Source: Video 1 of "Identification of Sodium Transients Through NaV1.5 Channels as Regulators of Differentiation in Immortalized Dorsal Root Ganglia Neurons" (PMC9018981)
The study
The authors use F11 cells, an immortalized hybrid of mouse neuroblastoma and rat embryonic dorsal root ganglion neurons, to look for genes and ion channels that regulate neuronal differentiation, combining imaging, ion and membrane potential measurements and RNA sequencing.

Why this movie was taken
It is part of the basic description of the cells. Cells were seeded on poly-D-lysine in a 96-well plate; after 24 h the culture medium was replaced with differentiation medium (dibutyryl-cAMP, forskolin, 0.5% serum). They were filmed at 37°C and 5% CO2 on an Operetta system, 10X objective, digital phase contrast, every 30 min for 72 h. The green is most likely a display colour: no fluorescent marker is described for the time-lapses. Single panel with black side borders; no clock or scale bar is visible in the frames supplied. The file has no descriptive caption; that this well received differentiation medium, not plain culture medium, is inferred from the text and is likely but not labelled.

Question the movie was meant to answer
Does cell shape, including the length of any neurites, change over three days in this medium, and if so, when and how?

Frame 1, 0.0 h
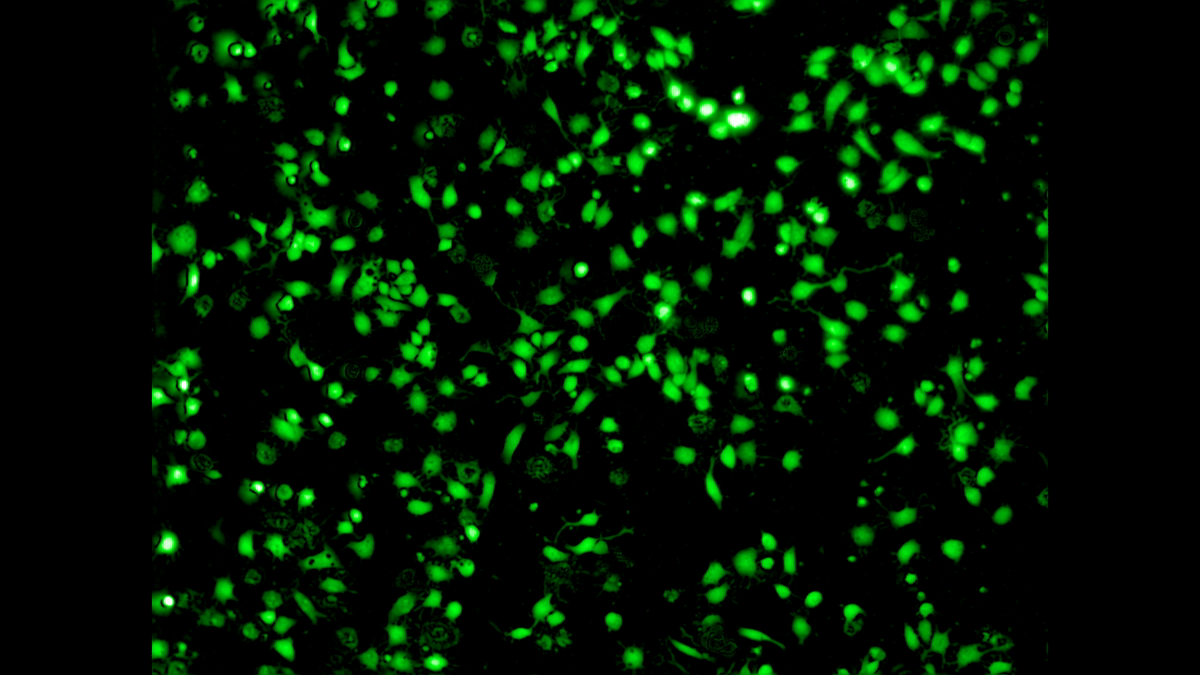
F11 cells carry two inheritances: the neuroblastoma parent keeps them dividing, and the embryonic sensory neuron parent gives them a capacity to become neuron-like. The differentiation medium, probably used in this well, should push that balance. Forskolin activates adenylyl cyclase and dibutyryl-cAMP mimics its product, so PKA and CREB-driven transcription are expected to rise. Cutting serum removes mitogens and, in other neuroblastoma lines, relieves the Rho-driven contraction that holds neurites back. Poly-D-lysine gives growth cones a charged surface to grip. The test is whether, and when, these cells convert cell bodies into long microtubule-filled processes.

At the start most cells remain undifferentiated: compact, rounded or polygonal bodies, alone or in small clusters, edged with short spikes that are probably filopodia or retraction fibres. Some are spindle-shaped, and a few already carry thin, winding processes several cell bodies long, so the population is mixed before any response to the medium could develop. Because phase signal tracks optical thickness, the brightest round cells are thick: in mitosis, loosely attached, overlapping or dying, which one frame cannot separate. Faint, lacy profiles could be very flat cells, remains of dead ones, or thick, loosely attached cells on which phase reconstruction fails. Open substrate remains between cells, leaving room for both division and outgrowth.

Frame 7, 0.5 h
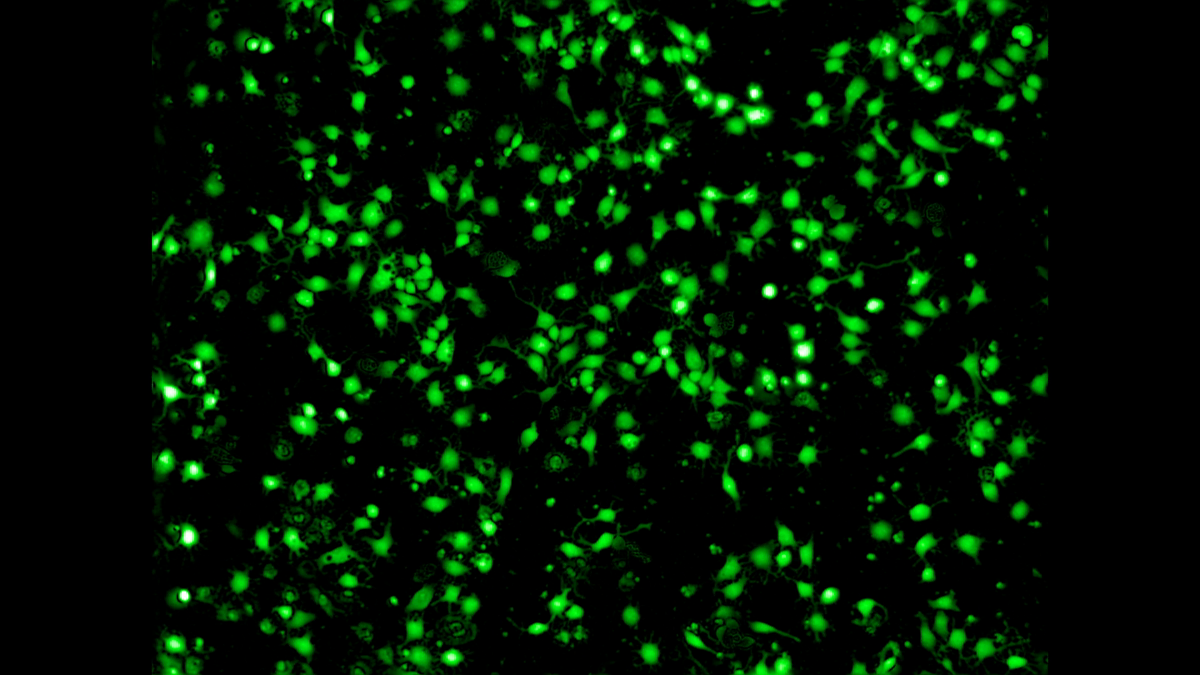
Within half an hour, many F11 cells have begun reworking their edges, while long neurites have hardly lengthened. One smooth oval cell now has short processes with broadened tips at both ends. Another has pushed out a tapered, forked process, and several bodies have gained pointed corners. Sharper focus may exaggerate the finest spikes, but not these shape changes. This speed suits actin remodelling rather than a new gene programme: in other neuroblastoma cells, raised cAMP lets PKA restrain RhoA within minutes, relaxing contraction so that protrusions advance. Serum withdrawal would act in the same direction. The pre-existing long, winding process keeps its course and approximate reach.

One oval cell has become rounder and optically thicker, probably entering mitosis, although detachment is possible. A bright sphere now lies beside a lacy profile, and smooth, faint discs sit beside others, so some lacy profiles may be loosely attached or out-of-focus cells rather than only flat cells or remnants.

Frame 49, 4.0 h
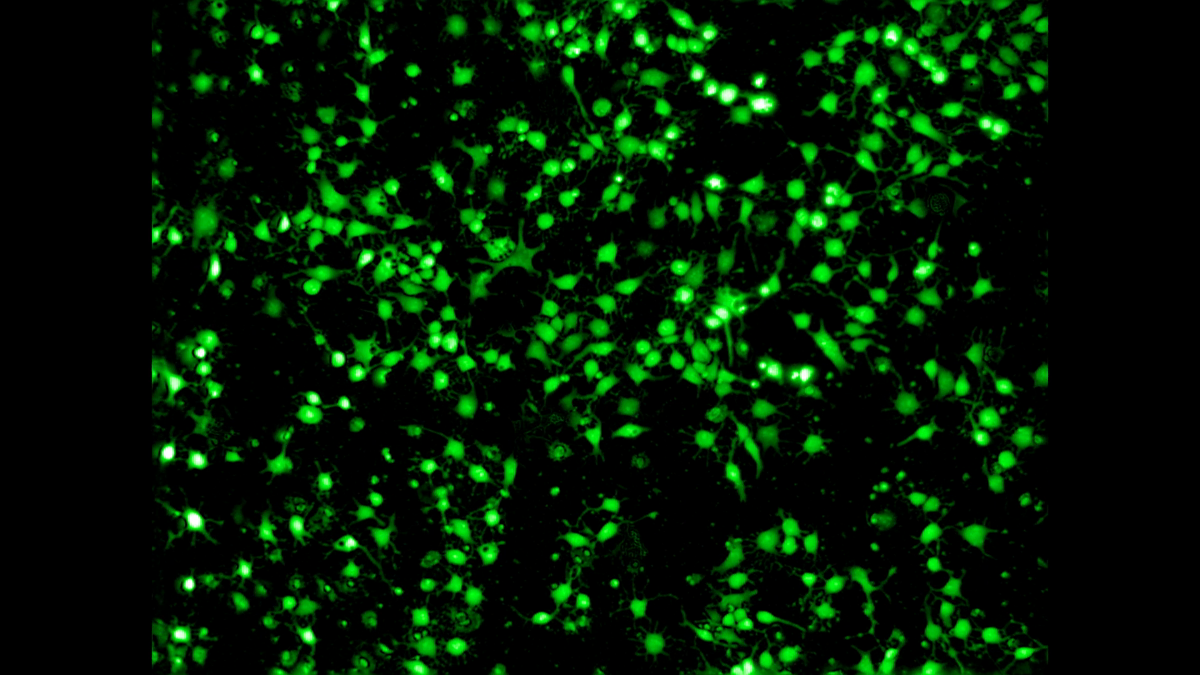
Many F11 cells are now anchoring, spreading and polarising, so the population is gaining substrate contact and short new processes before mature neurites dominate. Total thin-process length roughly doubles, mostly by 1.5 h, although softer focus at the start exaggerates the gain. One bright, rounded cell flattens into a triangle between 0.5 and 1.0 h and draws out a tapering process by 2.5-3.5 h, which has shortened by 4.0 h as the cell becomes spindle-shaped. That reversal suggests actin-driven exploration whose extension has not yet been secured by microtubules and adhesions. A nearby round cell, in contrast, keeps its new long, thin process.

Where one lacy profile lay, a flat multipolar cell emerges with a round body full of small holes pressed against it, and a lobed cluster beside another such profile sprouts radiating processes. Some lacy profiles therefore marked living, thick or loosely attached cells. Cycling also continues: at least two bright round cells split into pairs by 1.5 h, so some spreading is probably post-mitotic. A chain of bright cells stays compact throughout, too long for ordinary mitosis in all of them; thickness or overlap is more likely.

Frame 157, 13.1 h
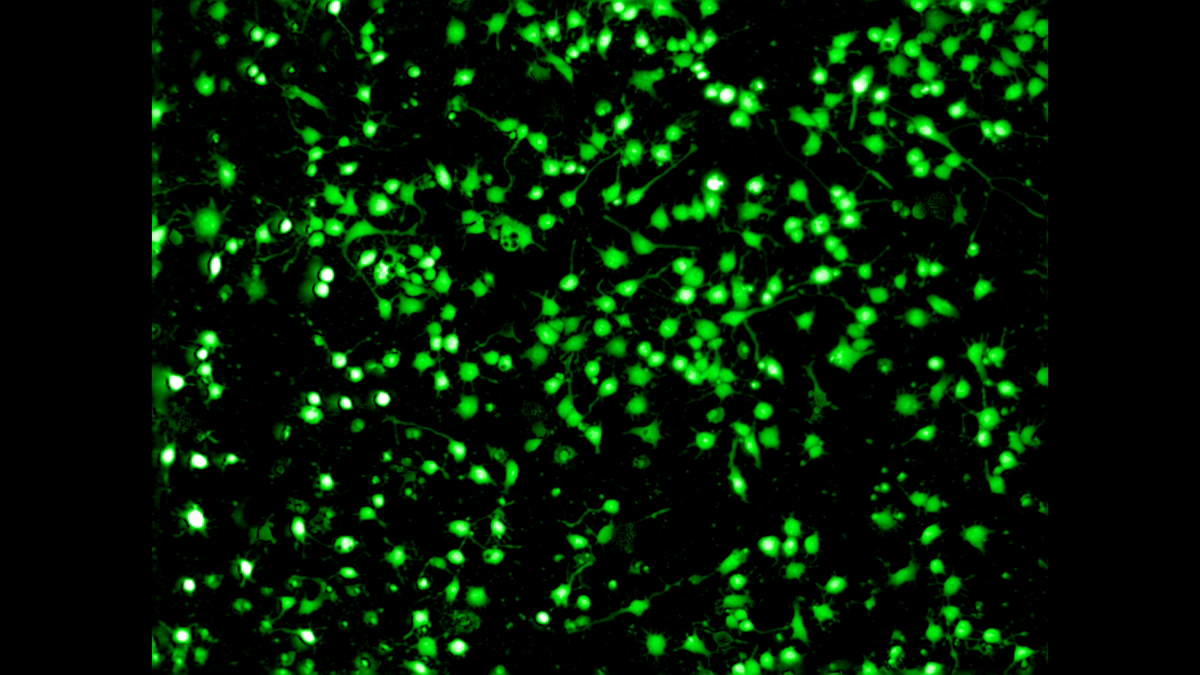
A subset of F11 cells now commits to long neurites, while many neighbours withdraw their fine spikes and become smoother and rounder; total thin-process length falls by about 40% from its level near 3 h. In the central cluster, one downward process is long by 10.1 h; a second extends sideways from about 10.6 h and by 13.1 h appears to meet a thick, round neighbour. One cell has drawn out opposing processes, another a long, straight one, and a third a branched neurite many cell bodies long. Growth over hours probably means microtubules are entering and stabilising selected protrusions, with membrane addition and perhaps early cAMP-driven gene expression supporting them. Contact between processes and cells does not show synapses.

Commitment is still reversible: a lower multipolar cell extends a long arm around 10.1 h that is gone by 13.1 h. The flat multipolar cell withdraws its arms beside the holed round body, whose many small holes have become a few large ones, as fusing vacuoles would. Several bright round cells split into pairs between 8.6 and 13.1 h, but the widespread rounding is too prolonged to be mitosis alone; weaker adhesion or serum-withdrawal stress could contribute.

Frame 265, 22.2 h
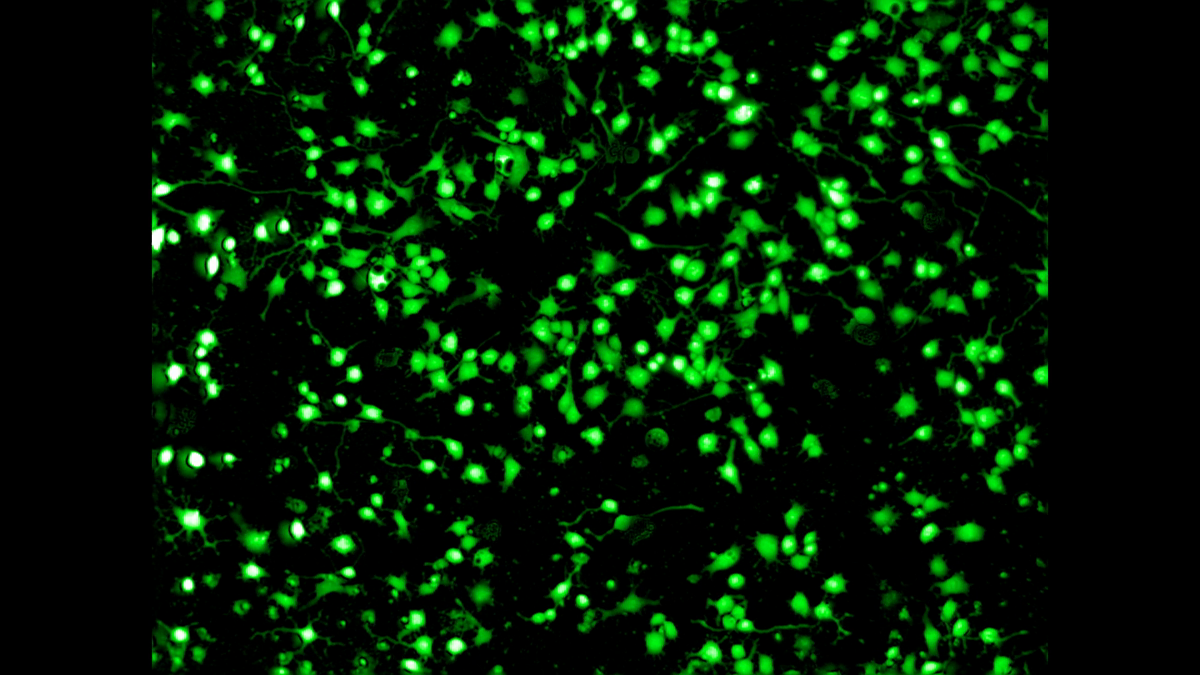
The F11 population is sorting into cells that hold neurites for many hours and cells that lose them. A central bipolar cell keeps both arms throughout, suggesting that adhesion and microtubules now stabilise its axis. A nearby cell shifts its body back and forth along its own shaft while its leading process lengthens to near a bright cluster, resembling nucleokinesis. From the left edge, a neurite already spanning several cell bodies by 17.6 h reaches about eight at 22.2 h. A compact cell below spreads into a star, then carries branched arms.

Having a neurite does not end cycling. In the central cluster, the cell that had sent out the sideways process withdraws to a short taper, rounds up by 20.6-21.1 h and yields two cells by 21.7-22.2 h. Its neighbour with the downward process rounds up at 19.6 h, losing that process within 30 minutes, and by 21.1 h leaves a flat cell and a clump of small globules; incomplete division or partial death could explain this. Another round cell splits into about four at 18.6 h, probably a multipolar mitosis. The holed cell crawls several body lengths with its now two or three large holes, favouring vacuoles or engulfed material.

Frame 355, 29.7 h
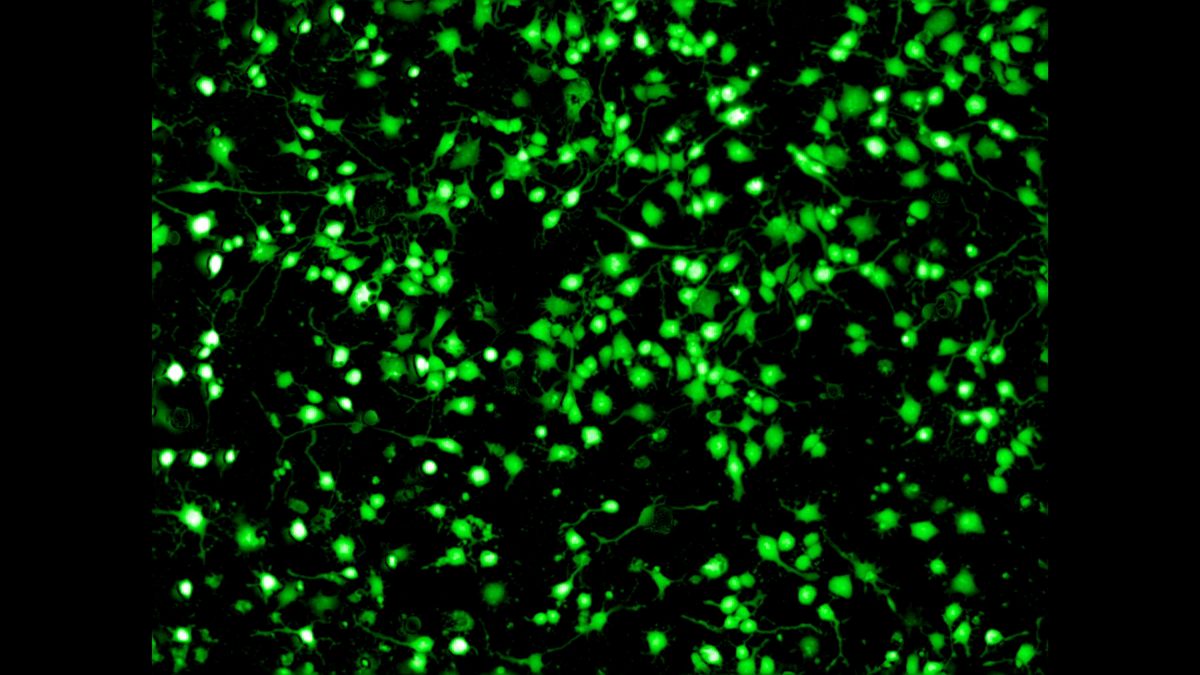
The F11 cells that hold neurites now use them as tracks, while further cells join them. The left-edge cell becomes a spindle and slides inward along its own neurite, leaving a trailing process while the leading one reaches further. A lower central cell likewise shifts its body, by less than its own length, along its shaft. In migrating neurons, actomyosin and dynein both contribute force to move the nucleus [PMC7490296]; that is only a guess here. The central bipolar cell instead keeps its place and both arms, and the lower-left star retains its branched arbor. Toward the lower right, a cell has put out long processes in opposing directions by 29.7 h.

Many neighbours stay compact, so commitment remains uneven, but some bright, rounded cells elongate, so rounding is not a fixed fate, and others divide. The holed cell parts from the flat, arm-bearing cell it had been pressed against at about 25.2-25.7 h and moves on alone with its holes, so they were probably two cells. It turns faint and lacy near 26.7-27.2 h, is thick again by 28.2 h and spreads by 29.7 h; a lacy look alone therefore cannot prove death.

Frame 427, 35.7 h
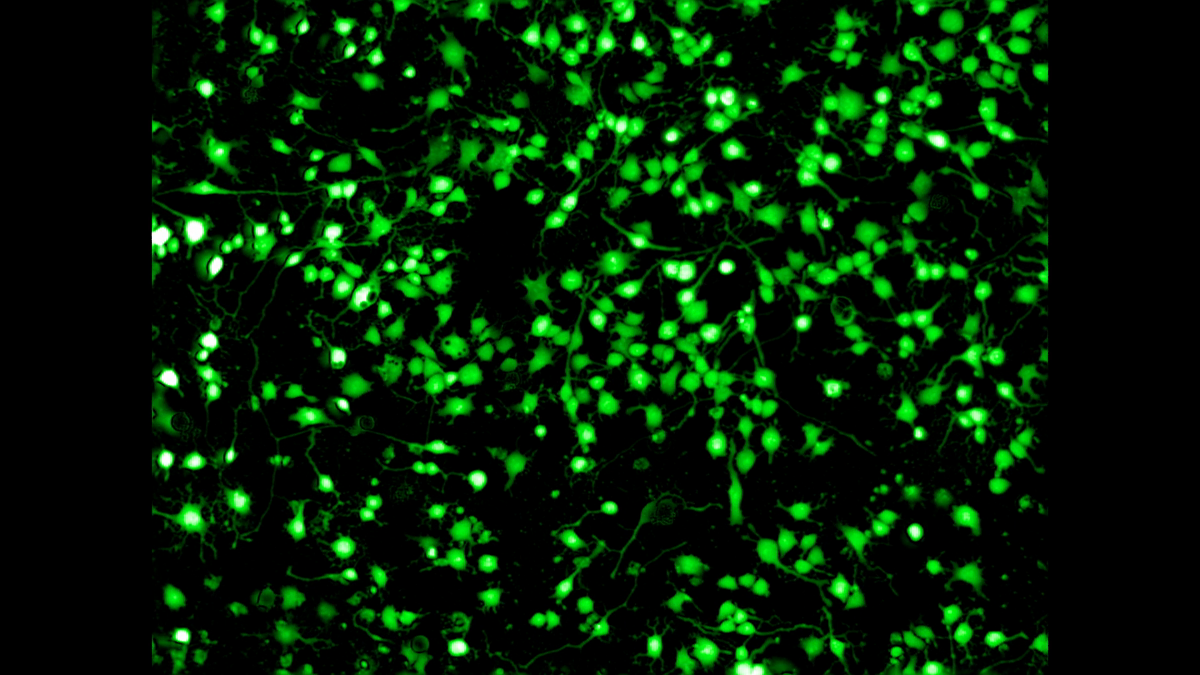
The F11 population is still turning over: stable neurites coexist with retraction, division and possible death. The left-edge spindle now holds its position after its earlier slide, and the central bipolar cell keeps both arms. The lower central cell instead moves farther from its cluster, trailing a thick process, while a nearby thin neurite gains several cell bodies of length. In contrast, a thick, elongated cell or cell pair stretches at 31.7 h, then contracts into a lobed cluster by 34.7 h, and the lower-right cell loses its long opposing arms. Probably microtubules and adhesions hold some processes against actomyosin contraction, but not others.

One compact cell beside the bipolar cell rounds up brightly and becomes two by 31.7 h; another near the lower-right star rounds at 33.2 h and is a pair by 34.7 h, while a polygonal neighbour has just rounded up. These are probable mitoses. Another cell becomes knobby at 34.7 h and bears small globules by 35.7 h, consistent with blebbing. One profile that had looked lacy since about 17 h becomes a thick, fringed cell by 33.2 h and stays so, showing how long a living cell can be misread as a remnant.

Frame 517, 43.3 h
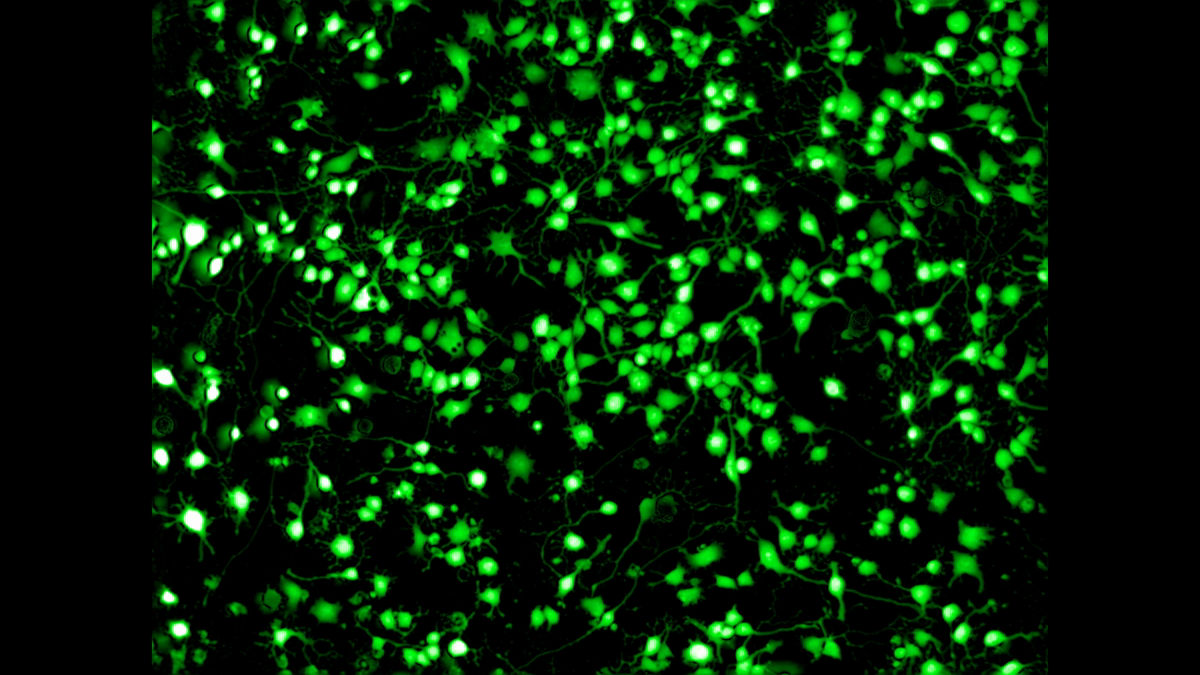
The F11 cells are moving into open substrate and strengthening neurites, but their bodies remain mobile along them. A star-shaped cell at the edge of the central gap crawls two to three cell bodies into it, throws out a long arm by 39.5 h and keeps several radiating processes that it goes on reshaping. Poly-D-lysine probably supplies the grip, while actin-driven protrusion chooses the direction. The bipolar cell beside it still holds both arms, as expected if microtubules stabilise its axis. The lower central cell reverses its earlier outward move: its body slides back toward the cluster and leaves a thinner process behind, so its translocation is bidirectional rather than committed migration. A thick, rounded cell near the left edge grows a tapering process, another sign that rounding does not exclude polarising.

Neurites do not exclude division either: left of the gap, a cell with a long, tapering process loses it and rounds up between 35.7 and 36.3 h, then becomes two cells at 36.8 h that soon spread. The knobby cell looks lacy from 37.0 to 39.5 h, then returns as a thick, lobed cell on its process by 40.8 h; reversible blebbing, or a focus effect, now fits better than death.

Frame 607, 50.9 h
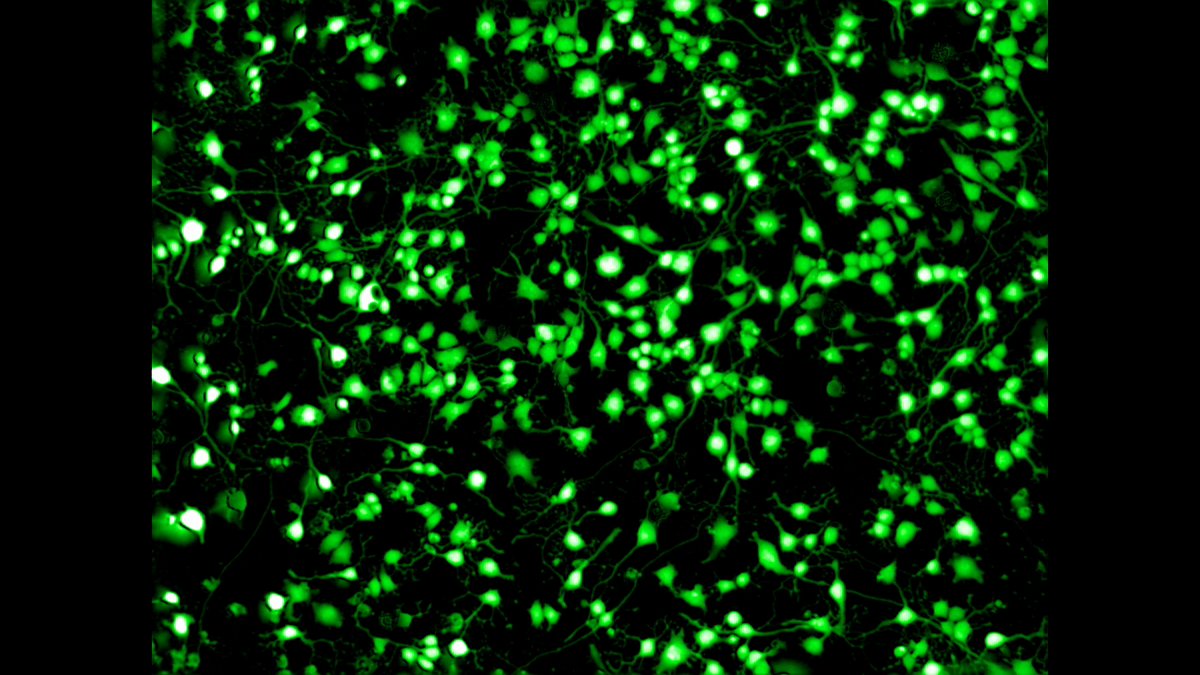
The F11 population is still cycling while neurites grow, and cells that already carry processes are among those dividing, so the differentiation medium has not forced a uniform exit from the cell cycle. Above the central gap, a cell with a branched arbor loses its branches and is a smooth sphere by 45.8 h; at 47.8 h it separates into three cells that persist, probably a tripolar mitosis. Multipolar division follows polyploidy or cell fusion in other tumour lines [PMC6721694], and F11 is a fusion hybrid. To the right, a tapered cell rounds at 46.3 h, is a pair at 46.8 h, and bears a process again by 47.3 h. Neurites in such cells are evidently dismantled for mitosis and can be rebuilt quickly.

The star-shaped cell turns back and ends close to the gap edge it had left, repeatedly replacing its arms, as expected of actin-driven exploration. The bipolar cell keeps both arms, though one changes course. At the left edge, a bright cell now carries a branching neurite several cell bodies long, so outgrowth is still starting late. Below it, one star loses most of its radiating processes and another turns faint from 47.3 h, which could be flattening, a focus change or death.

